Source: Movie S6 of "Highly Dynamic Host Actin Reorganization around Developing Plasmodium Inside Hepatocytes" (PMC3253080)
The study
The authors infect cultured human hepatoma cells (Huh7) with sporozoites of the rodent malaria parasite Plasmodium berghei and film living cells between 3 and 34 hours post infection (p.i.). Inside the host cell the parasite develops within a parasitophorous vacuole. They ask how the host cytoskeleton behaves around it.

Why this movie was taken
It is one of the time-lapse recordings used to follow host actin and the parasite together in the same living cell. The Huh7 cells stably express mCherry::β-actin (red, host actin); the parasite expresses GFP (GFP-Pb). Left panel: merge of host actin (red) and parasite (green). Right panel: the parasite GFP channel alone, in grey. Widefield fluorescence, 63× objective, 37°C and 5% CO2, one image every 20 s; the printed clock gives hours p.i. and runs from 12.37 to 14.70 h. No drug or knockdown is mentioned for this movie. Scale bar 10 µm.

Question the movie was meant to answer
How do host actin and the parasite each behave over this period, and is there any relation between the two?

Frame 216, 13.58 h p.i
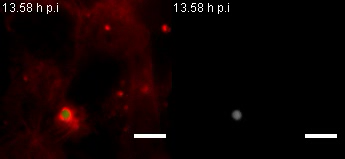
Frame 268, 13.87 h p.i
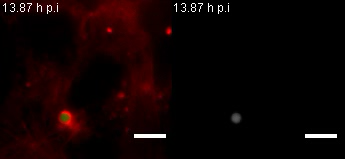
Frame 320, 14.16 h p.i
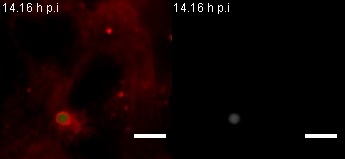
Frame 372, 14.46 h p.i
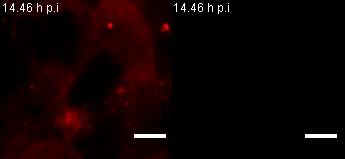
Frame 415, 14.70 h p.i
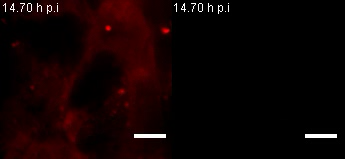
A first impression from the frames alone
Parasite GFP is lost almost in one step while the host actin ring is still open. Seen: GFP is a sharp, round disc at 14.23 h and absent at 14.30 h. The notes place most of the loss between two consecutive images at about 14.25 h, with the actin ring unchanged at that moment and flattening only afterwards. Established: cytosolic GFP leaves a cell quickly if its membrane breaks, and GFP dims at acidic pH. Inference: sudden membrane failure (parasite plus vacuole) or rapid acidification inside an actin-coated vacuole, followed by collapse. Slow crushing, gradual digestion and bleaching fit poorly. The order separates the killing step from the collapse step.

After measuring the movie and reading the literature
Parasite glow vanishes before its actin shell collapses
In the one movie where it can be seen, a malaria parasite inside a liver cell lost about 83% of its green glow between two images 20 seconds apart while the host actin shell around it was still open, and the shell flattened over about the next five minutes; why the glow was lost was not tested.

In one event of one (Movie S6), the parasite's disappearance was abrupt and came before its actin shell closed. The cause could not be tested: there is no membrane or pH marker, and none of the five other movies opened contains a disappearing parasite.

What is seen. At 14.25 h the summed GFP fell by about 83% between frames 335 and 336, and nothing was detectable at the parasite from frame 337. The remnant kept its position and did not broaden. Four of four other movies with a GFP channel show no lasting step. The host actin ring was unchanged at frame 336 (11.7 x 13.5 pixels, against 11.5 x 13.2), began to flatten at about frame 337, and reached 7.2 x 11.5 by frame 352, over five minutes later. The first reader's order holds, but closing starts sooner than stated, and its first step is blurred by a focus change and a probable codec refresh. Frame differencing gave no independent start time.

What counts against a simple reading. The GFP decline before the step speeds up, from a time constant of 142 minutes over the long fit to 101 over the last part, so a small earlier leak is not excluded. The actin rim was already dimming while the ring widened. The parasite rounded and apparently swelled over the last 50 minutes at steady edge sharpness, but only regained an area it had earlier. No green rise was seen in the host cell, although less than half a grey level is expected. Another eliminated parasite, in Fig S3A, is caught partly dimmed, so abrupt loss may not be general.

What is inferred. Failure of the parasite's membrane barrier is the likeliest cause (about 55%). Acid quenching is a serious rival: a later study uses GFP loss in P. berghei liver stages as its sign of acidification and sees shrinkage follow. Channel failure is unlikely, since Fig 6 at 14.47 h still shows background and a faint green spot. Bleaching and immediate crushing do not give such a step.

What is known. The source paper reports this elimination and scores events by vacuole closure after GFP disappearance, but does not time the loss; Fig 6 skips it. In Toxoplasma, vacuole rounding, sudden rupture and later parasite permeability are established.

What is left as new is the speed, and the open ring at that moment, in one parasite. In this parasite, late closure of the shell did not remove the GFP; earlier squeezing may still have injured it.

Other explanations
1) Acid quenching of GFP after lysosome fusion, about 28%. For: PMC6538699 takes GFP loss in P. berghei liver stages as acidification and sees shrinkage follow. Against: below about 5% in 20-40 s would need strong acidity throughout the parasite cytosol (inference from GFP's known pH dependence). Untested here.
2) Both together: cannot be separated from these; counted within them.
3) Expulsion or axial jump, about 7%. The paper raises expulsion. Against: no shift or broadening at 336, ring still in place. 
4) GFP channel or display failure, about 5%. Against: ring closes after; Fig 6 at 14.47 h still shows background and a faint green spot, and the movie shows a faint spot at 337 and later. These do not strictly prove normal excitation at frame 336, and no second parasite is in view.
5) Bleaching, under 2%: fits the slow decline (87-332 min in other movies), not the step.
6) Crushing as the immediate cause, about 3%: the ring was not narrowing just before. Damage from squeezing earlier in the movie is not excluded.

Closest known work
Nearest: PMC6538699 (passages read), P. berghei in HeLa: GFP fades as a smooth LAMP1 rim forms, read as acidification; mCherry parasites then shrink. Same: GFP loss then shrinkage in a liver stage. Differs: rim change timed only as under 30 min; no actin and no 20 s step in the passages read.
PMC2629126 (passages read), Toxoplasma in IFN-gamma-treated mouse cells: vacuole rounds, ruptures suddenly; parasite permeable about 20 min later. Differs: parasite, IRG-driven, host cell then dies, no actin shell. 
PMC3253080 (source, opened): same event, order stated, step not timed.
PMC5995216 (passages read): review citing the source's actin cage; no timing seen. PMC3515443 (passages read): no loss event found. PMC2920849: abstract opening only, actin and Cryptococcus expulsion; a lead.
Left as new: the speed (about 83% in one 20 s interval) and that the actin ring was still open at that frame, in one parasite.

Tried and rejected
Whole-ring frame differencing shows no unusual jump at 335-337 beyond drift and focus shifts: it does not date closure, and gives no support to a sharp start at 337. Radial profiling lost the lumen after about frame 353; those values were dropped. Host-wide green after loss: no rise, uninformative because of clipping. The faint green spot seen after loss was considered as ejected parasite material and rejected: faint spots are already present in Fig 6 before the loss. One-frame GFP brightening at S6 frame 41 and S5 frame 190 looks like a pause with dark recovery (inference) and is unrelated. Literature searches did not show this one-interval loss inside an actin shell; they match titles and abstracts only, so this is weak evidence of absence. Tests needed and not possible here: raw files, pH-stable reporter, vacuole-membrane and lysosome markers, more events.

